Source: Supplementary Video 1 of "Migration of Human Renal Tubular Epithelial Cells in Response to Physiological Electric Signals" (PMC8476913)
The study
The authors culture human renal epithelial cells in thin, sealed glass chambers, pass a direct current through them via agar-salt bridges, and test how electric fields of physiological strength affect single cells and wounded monolayers, and whether Erk1/2, p38 MAPK and Akt signalling is involved.

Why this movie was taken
It is part of the basic description of single, sparsely plated cells in a field. The cells are HK-2, a human renal proximal tubular epithelial line, with no inhibitor mentioned. The images are greyscale, apparently transmitted light, with no fluorescent marker described. It is one panel. The printed label gives the field: 200 mV/mm, anode (+) at left, cathode (-) at right; the arrow points from + to -. Recording lasted 6 h, with images every 5 min according to the methods; the file repeats many frames (about 79 distinct of 360). No clock or scale bar is visible in the frames shown.

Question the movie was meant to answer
How do single HK-2 cells behave during 6 h in the field, and does any movement have a preferred direction or speed relative to the electrodes?

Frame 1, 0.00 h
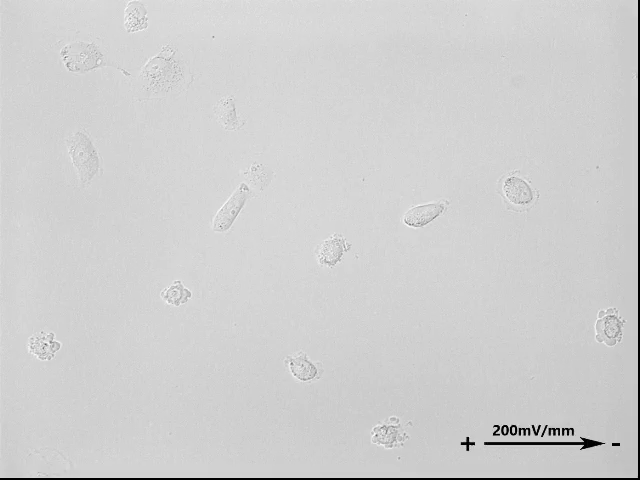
These are isolated human proximal tubule cells (HK-2), which line the nephron as a sheet in life but here lie too far apart, for the most part, to guide one another by contact. Each must adhere through integrins, push out an actin-driven lamellipodium, and retract its rear by actomyosin contraction; without a cue, the choice of front is largely random. The 200 mV/mm field supplies a possible cue. It would impose only a few millivolts across a cell, and in other cells such fields are thought to bias membrane potential and charged surface proteins, feeding into PI3K/Akt, MAPK and actin. Many epithelial cells migrate toward the cathode, but direction varies with cell type, so it must be measured here.

At the start the population is mixed and has no common axis. Some cells are well spread, with thin margins around a granular body; a few are elongated, at differing angles, and one keeps a thin process, probably a tail, reaching toward a neighbour. Several others are compact and ringed by rounded blebs, where membrane has probably detached from a contractile cortex. Incomplete spreading, handling stress or early death could each explain that, and one frame cannot separate them or reveal any movement.

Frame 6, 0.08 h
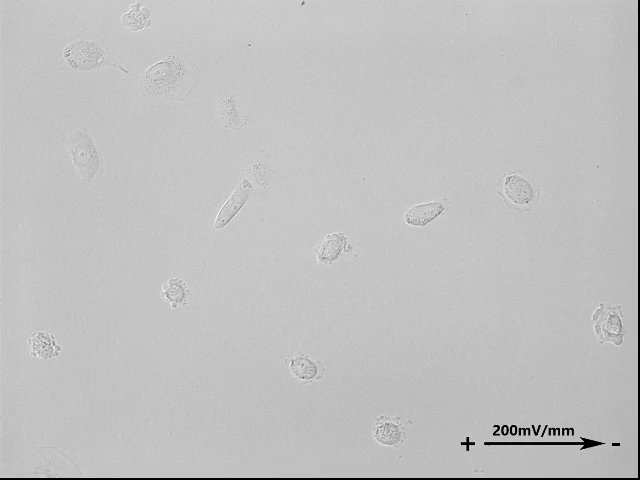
The cells are remodelling their edges but have not begun to travel: over these five minutes their bodies stay almost in place, with no shared shift toward either electrode. Blebbing is active. The cell nearest the cathode replaces its ring of round blebs with flatter, irregular lobes, the lowest cell loses most of its large blebs and rounds into a smoother body with small projections, and the topmost cell gains new ones. In other cells a bleb swells and is pulled back by a rebuilt actomyosin cortex within a minute or two, so each frame probably catches a different set. The lowest cell's smoothing fits recovery or spreading better than death, though apoptotic blebs are dynamic too.

Among the spread cells, the elongated one narrows and its free end tapers, probably by contraction, while a well-spread cell shows a broad thin margin on its cathodal side. A slight focus change may sharpen that margin, so it is not yet evidence of field-directed polarity.

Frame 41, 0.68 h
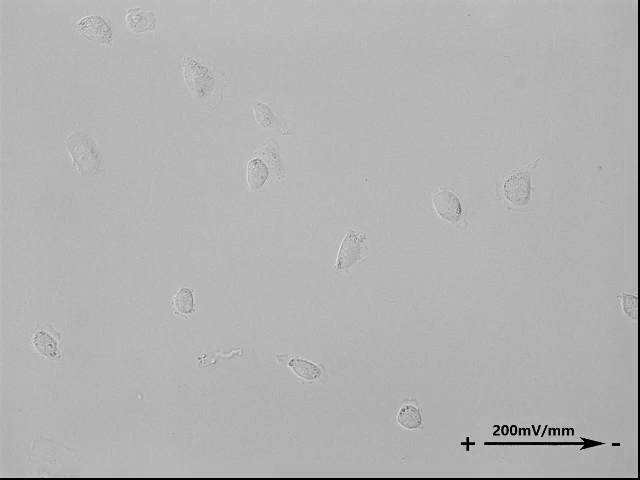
The population is beginning to move toward the cathode, unevenly and after a slow start. Roughly half the cells shift cathodally, most clearly later in the interval, while several hardly move, which argues against stage drift. The well-spread cell noted earlier keeps its thin cathodal margin and advances behind it, so that margin now looks like a true lamellipodium. Actin assembly is probably being biased to the cathode-facing edge as the rear releases, but without a field-off control, chance polarity cannot be excluded for single cells.

Most blebbing cells are spreading, which weakens the early-death reading. The cell nearest the cathode pushes its ring of blebs outward as a flat lamella forms beneath, then polarises and is leaving the field of view. Its cortex has probably reattached as adhesions formed. The elongated cell abruptly retracts its free end, rounds up with blebs, then respreads beside its neighbour, consistent with rear adhesions failing under actomyosin tension. The long tail seen earlier has also gone.

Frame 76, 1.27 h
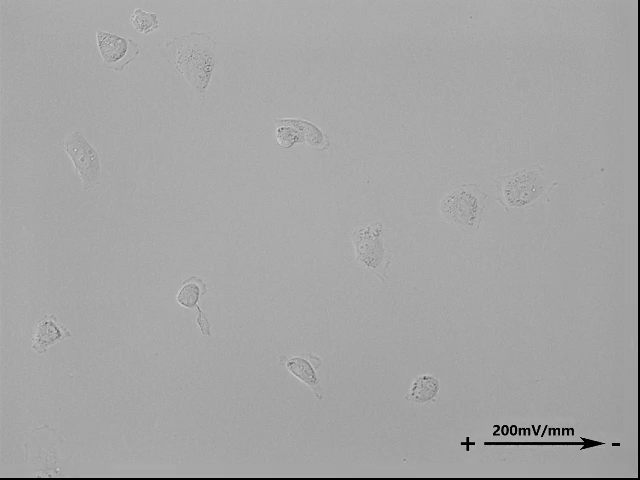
The cathodal bias persists, but each cell follows it in fits and starts, and polarity is not yet locked to the field. Several bodies move cathodally, including the uppermost member of the central trio, while the large oval cell near the anode hardly moves. The cell with the broad cathodal lamellipodium loses it, spreads a thin sheet on its opposite, upper side and drifts slightly back. My earlier reading of a field-set front was too firm: the field probably weights competing protrusions rather than fixing one.

The lowest cell contracts and blebs, throws out one long projection around 0.98 h, then pulls it in and respreads after moving sideways and cathodally. This recovery argues against apoptosis. Another compact cell extends a flattened pad on a thin neck, which swings from its anodal to its cathodal side, so the pad is probably weakly anchored. The central trio gathers into a tight, partly overlapping cluster as its lower members round up and move toward the third; adhesion or chance collision could hold them, so their motion is no longer strictly single-cell.

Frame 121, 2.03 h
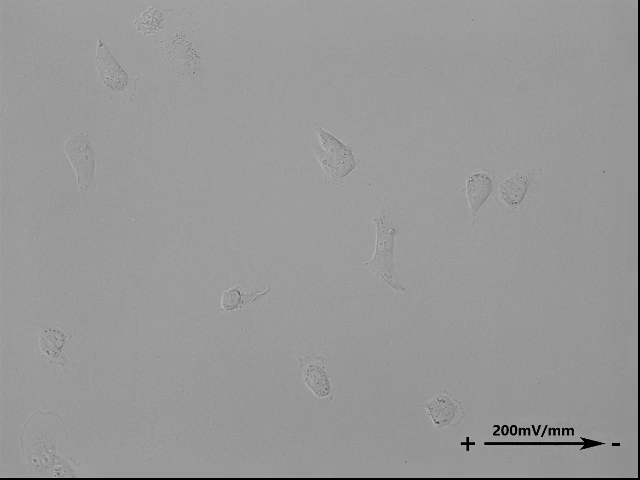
The cathodal bias is clearer, but it works through repeated contraction and respreading rather than a steady glide. The compact cell's necked pad shortens against the body, blurs out of focus, then reappears and swings around the cell's far side between 1.44 and 1.69 h. The projection on the cathodal side by 1.77 h is therefore probably the same weakly anchored pad, while the body ruffles and advances about two of its own diameters. The neighbour below it withdraws its tail, rounds and respreads nearer the cathode. Releasing old adhesions probably frees the actin machinery for the field to bias the next protrusion.

The central cluster keeps moving cathodally while its rounded member, at the rear, respreads against its partner. Only two outlines are now clear among its three cells, so two of them probably overlap. Adhesion or traction between them could account for their shared travel.

Exceptions persist: the large oval cell stays put, the broad spread cell nearby drifts anodally, and one neighbour moves mainly across the field. Another cell stretches across the field while shifting only modestly cathodally; other cell types can align this way, but one example may be chance.

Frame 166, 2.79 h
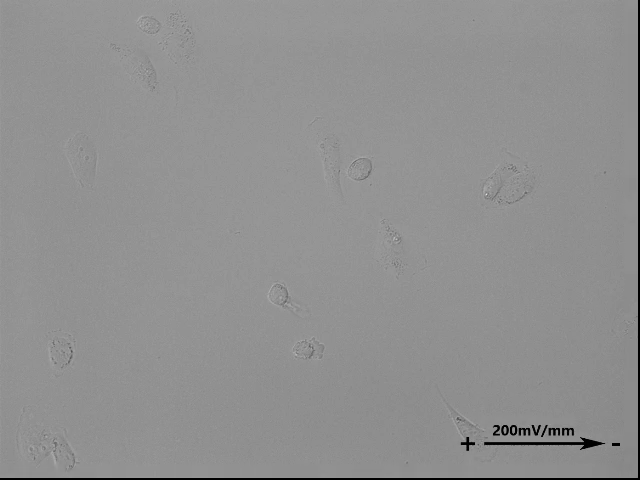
The cathodal bias persists, now most clearly in cells with a front-rear axis. The upper cell near the anode and the lowest cell both advance behind cathode-facing thin margins, trailing tapered anodal tails. The compact cell blebs around 2.28 h, then smooths and moves cathodally. Its foot points roughly cathodally but sways from image to image and at times loses focus, so it probably lifts off the glass and gives little traction.

The central cluster opens into two visible bodies, weakening the case for stable adhesion; its third cell is not seen to leave and probably still overlaps one of them. The cathodal body abruptly loses its elongated shape and becomes a smooth sphere between 2.62 and 2.70 h. Tail release is likely, but early mitotic rounding is possible. The rear cell of the cathodal pair instead stretches against its partner, then withdraws its tail and overlaps it, so contact neither reliably holds nor repels.

The cell stretched across the field shortens and spreads cathodally, making stable alignment unlikely. The compact cell's lower neighbour rounds and moves mainly across the field; the large oval cell still stays put. A thinly spread cell begins to push into view from the cathodal edge at about 2.45 h.

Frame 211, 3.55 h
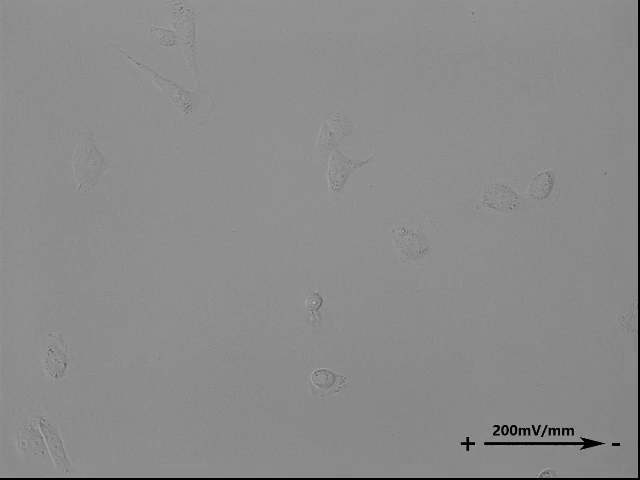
The cathodal response continues, and its speed depends largely on when a cell frees its rear. The lowest cell keeps its long anodal tail until about 3.04 h, rounds by 3.18 h with the tail gone, and surges cathodally, almost leaving view. The upper cell near the anode does the opposite: its front advances behind a thin margin while the tail tip stays fixed, so the body is drawn out. Persistent rear adhesions probably store tension that actomyosin later releases.

The overlapped cathodal pair changes order. The former rear cell moves around and over its partner behind a broad cathodal lamella between 2.79 and 3.13 h and becomes the leader, while the partner is left behind and slips slightly anodally. Contact therefore neither stops nor turns the overtaking cell.

The central sphere respreads as one cell, making mitotic rounding unlikely. It grows back into contact with its partner, shifting anodally even as a process points cathodally, so protrusion alone does not set travel. The partner body resolves into two cells by 3.46 h without rounding, so the third member had probably been overlapped.

The compact cell advances while remaining round; its foot blurs, probably lifting from the glass, and finally points across the field. At the cathodal edge, a thin cell still extends its margin anodally.

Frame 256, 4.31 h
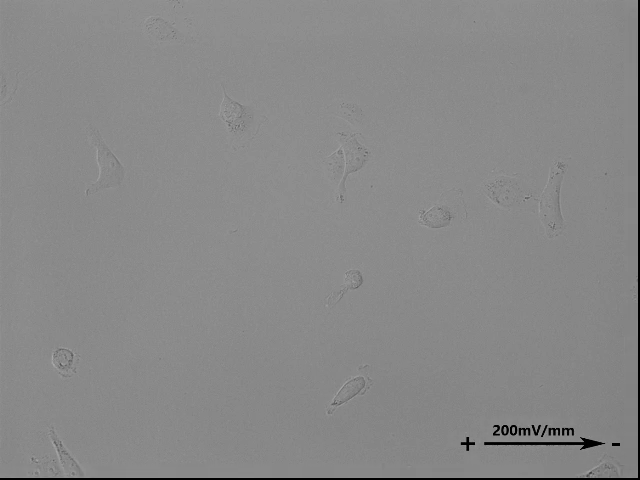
The cathodal response is now more widely shared, and cells reach it by several mechanical routes. Debris fixed to the glass has shifted cathodally by only about a third of a cell diameter since the start, far too little to explain their travel. The upper cell near the anode drops its long tail between 3.55 and 3.72 h, shortens, then advances behind a broad cathodal lamella at about three to four body diameters per hour, supporting rear release as the limiting step. The large oval cell below it, almost static until now, becomes a crescent, convex toward the cathode, probably because its middle advances while its ends remain anchored.

The compact cell moves cathodally as its foot swings to the anodal rear, so travel does not depend on the foot leading. Its lower neighbour loses its blebs, builds a cathodal ruffle and tapers behind. Within the central cluster, one cell slides past its partner, drawing out a tail.

Not all cells comply: the leading member of the cathodal pair stretches across the field, its partner barely moves, and one cell near the anode rounds and blebs. The thin cell at the cathodal edge withdraws almost entirely from view.

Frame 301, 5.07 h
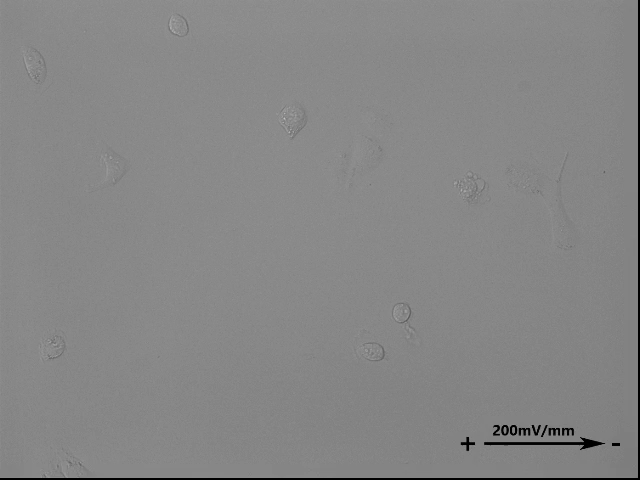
The cathodal response continues, still paced by rear release. The upper cell near the anode advances behind its thin front while its tail stretches, loses that tail between 4.73 and 4.82 h, then rounds and edges onward more slowly. Another cell enters from the anodal edge and continues cathodally, while the lowest cell leaves toward the cathode.

Release does not guarantee direction. The compact cell's lower neighbour loses its tail between 4.82 and 4.94 h and its cathodal ruffle with it, then moves largely across the field and spreads a thin sheet anodally. The cell behind the cathodal pair surges forward until about 4.48 h, then nearly stalls and later blebs, probably because its contracting cortex outpaces adhesion. The blebbing cell near the anode drifts anodally.

The compact cell advances almost three of its own diameters while its foot swings from the anodal rear around to the cathodal side, so the foot is neither a fixed tail nor a fixed front and is probably only loosely anchored. The central cluster shifts cathodally as one cell's tail thins, then fades while rounded cells sharpen, suggesting a focus shift rather than cell loss.

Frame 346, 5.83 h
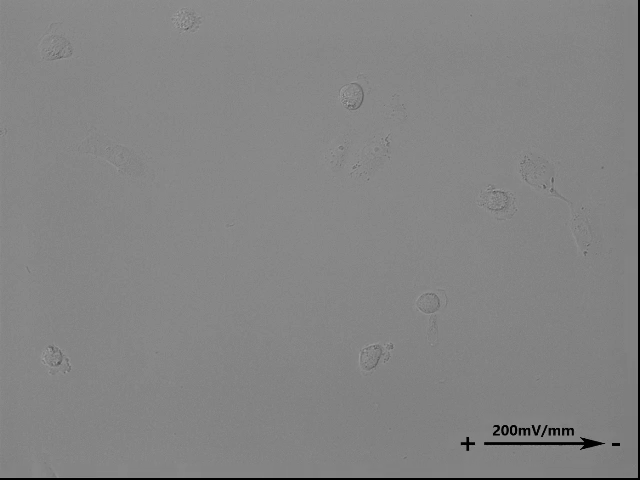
As the recording nears its end, the cathodal bias persists but still depends on each cell's adhesion. The upper cell that started near the anode, now round, moves mainly across the field until 5.24 h. It then travels cathodally behind a thin cathode-facing margin at close to three body diameters per hour and draws level with the central cluster, with no long tail. A rounded body can therefore still carry a lamellipodium. The cell behind the cathodal pair replaces its large blebs with a thin skirt by 5.32 h and resumes its advance, probably because its cortex and adhesions are re-engaging.

The crescent cell releases its lower anodal horn between 5.41 and 5.49 h and elongates cathodally from the remaining one, supporting anchored ends. The compact cell's foot points cathodally, then swings below the body as a separate thin cathodal margin forms, so the foot does not set direction. The leading member of the cathodal pair draws in the end it had stretched across the field and advances, leaving a narrowing tail still reaching its partner.

The central cluster reappears more sharply with its three cells, confirming a focus shift; one has shed its long tail but hardly advances. The compact cell's lower neighbour and the blebbing cell near the anode make almost no cathodal progress.

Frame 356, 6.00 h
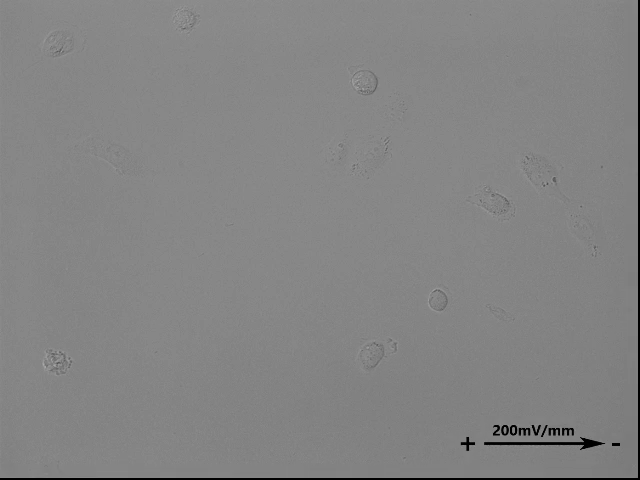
The recording ends with cathodal migration continuing in a few cells, while others change shape without progress. The round cell above the central cluster, the same upper cell that began near the anode, travels furthest, moving cathodally and across the field. Its thin margin shifts along its upper side and ends as a small fold at its anodal shoulder, so the fold is probably a displaced remnant of the front rather than a tail.

The compact cell edges cathodally while its foot stays below until 5.92 h. At 6.00 h the foot is missing from the body, and a similar tapered piece lies about two body diameters away on the cathodal side. In five minutes it would have moved more than any intact cell here, so the foot has probably broken free and been carried by fluid, as loose debris is; unrelated passing debris is also possible. The body's own cathodal margin shrinks meanwhile.

The cell behind the cathodal pair forms a tapered anodal rear and a thin cathodal front but barely advances, so polarity alone does not yield travel. The blebbing cell near the anode draws its side lobe into a ring of blebs, probably by cortical contraction.

Over six hours, the field appears to bias direction, while adhesion and rear release probably set each cell's pace; this movie lacks a field-off comparison.

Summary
Isolated HK-2 cells move by cycles of protrusion, adhesion, actomyosin contraction and rear release, and the field appears to bias where each cycle ends. At 0.00 h many cells are compact and blebbing, with no common axis. Most then respread, and a cathodal shift emerges from about 0.68 h. By 2.79 h some cells advance behind cathode-facing thin margins, trailing anodal tails. Tails that hold delay a cell, and their loss frees it: the lowest cell surges after about 3.04-3.18 h, and the upper cell near the anode shortens after 3.55-3.72 h, then advances until it lies above the central cluster at 6.00 h. By 4.31 h the response is widely shared; even the large oval cell has become a crescent bowed toward the cathode. Yet release, front and contact each fail to predict travel alone, and one cell of the cathodal pair overtakes its partner. At 6.00 h some cells still advance while the blebbing cell near the anode has gone almost nowhere. Biased actin assembly through PI3K/Akt or MAPK is plausible from other work, but no signal was visible here.

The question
Partly answered. Direction is fairly clear: after allowing for drift of the glass, all twelve cells that can be followed from 0.00 to 6.00 h end nearer the cathode, although two gain less than half a body diameter and some slip anodally for hours first. Speed varies widely. The upper cell near the anode covers about eleven of its body diameters, most of them after 3.55 h, and the compact cell about thirteen, at two to three per hour between 1.27 and 5.07 h. The large oval cell hardly moves through 2.79 h and gains about one diameter afterwards. Debris on the glass shifts by at most about a third of a cell diameter, so stage drift cannot explain the travel. However, there is no field-off or reversed-field comparison, no visible scale and few cells, and several enter, leave or overlap. The movie cannot establish causation, absolute speed or any speed increase.

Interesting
1. The two farthest movers use different shapes. The compact cell stays nearly round, whereas the upper cell travels at similar speed first with a tail and broad lamella, then as a round body with a thin cathodal margin. Rounded cells may crawl on weak adhesions, or electroosmotic flow along charged glass could help push them; loose debris appears and vanishes within five minutes, far faster than any cell, so the cells are at least tethered. Confidence: moderate for the pattern, low for cause. Test with beads, fixed cells, actin inhibition, added viscosity and field reversal.

2. The compact cell's foot swings around the body, sometimes out of focus, and at 6.00 h a similar piece lies free on the cathodal side. It is probably a loosely attached flap that broke off and was carried by fluid. If such a piece settled and crawled, its direction would be informative: in fish keratocytes, fragments and whole cells move in opposite directions in a field [PMC4603535]. Confidence: moderate that the foot is weakly anchored, low that the free piece is the foot. Test with membrane and nuclear dyes, faster imaging and isolated cytoplasts.

3. Cells respond at different times. The broad spread cell, the rear cell of the cathodal pair and the central cells already shift cathodally in the first hour, the compact cell starts after about 1.27 h, and the upper cell makes most of its gain in the second half. Average cathodal speed is about half a body diameter per hour in the first hour and over one in the fifth, but it does not rise steadily. Recovery from mounting or the chance timing of rear release could explain this. Confidence: moderate for the spread in timing, low for cause. Test by switching the field on at different times after spreading while imaging adhesions and cortical actin.

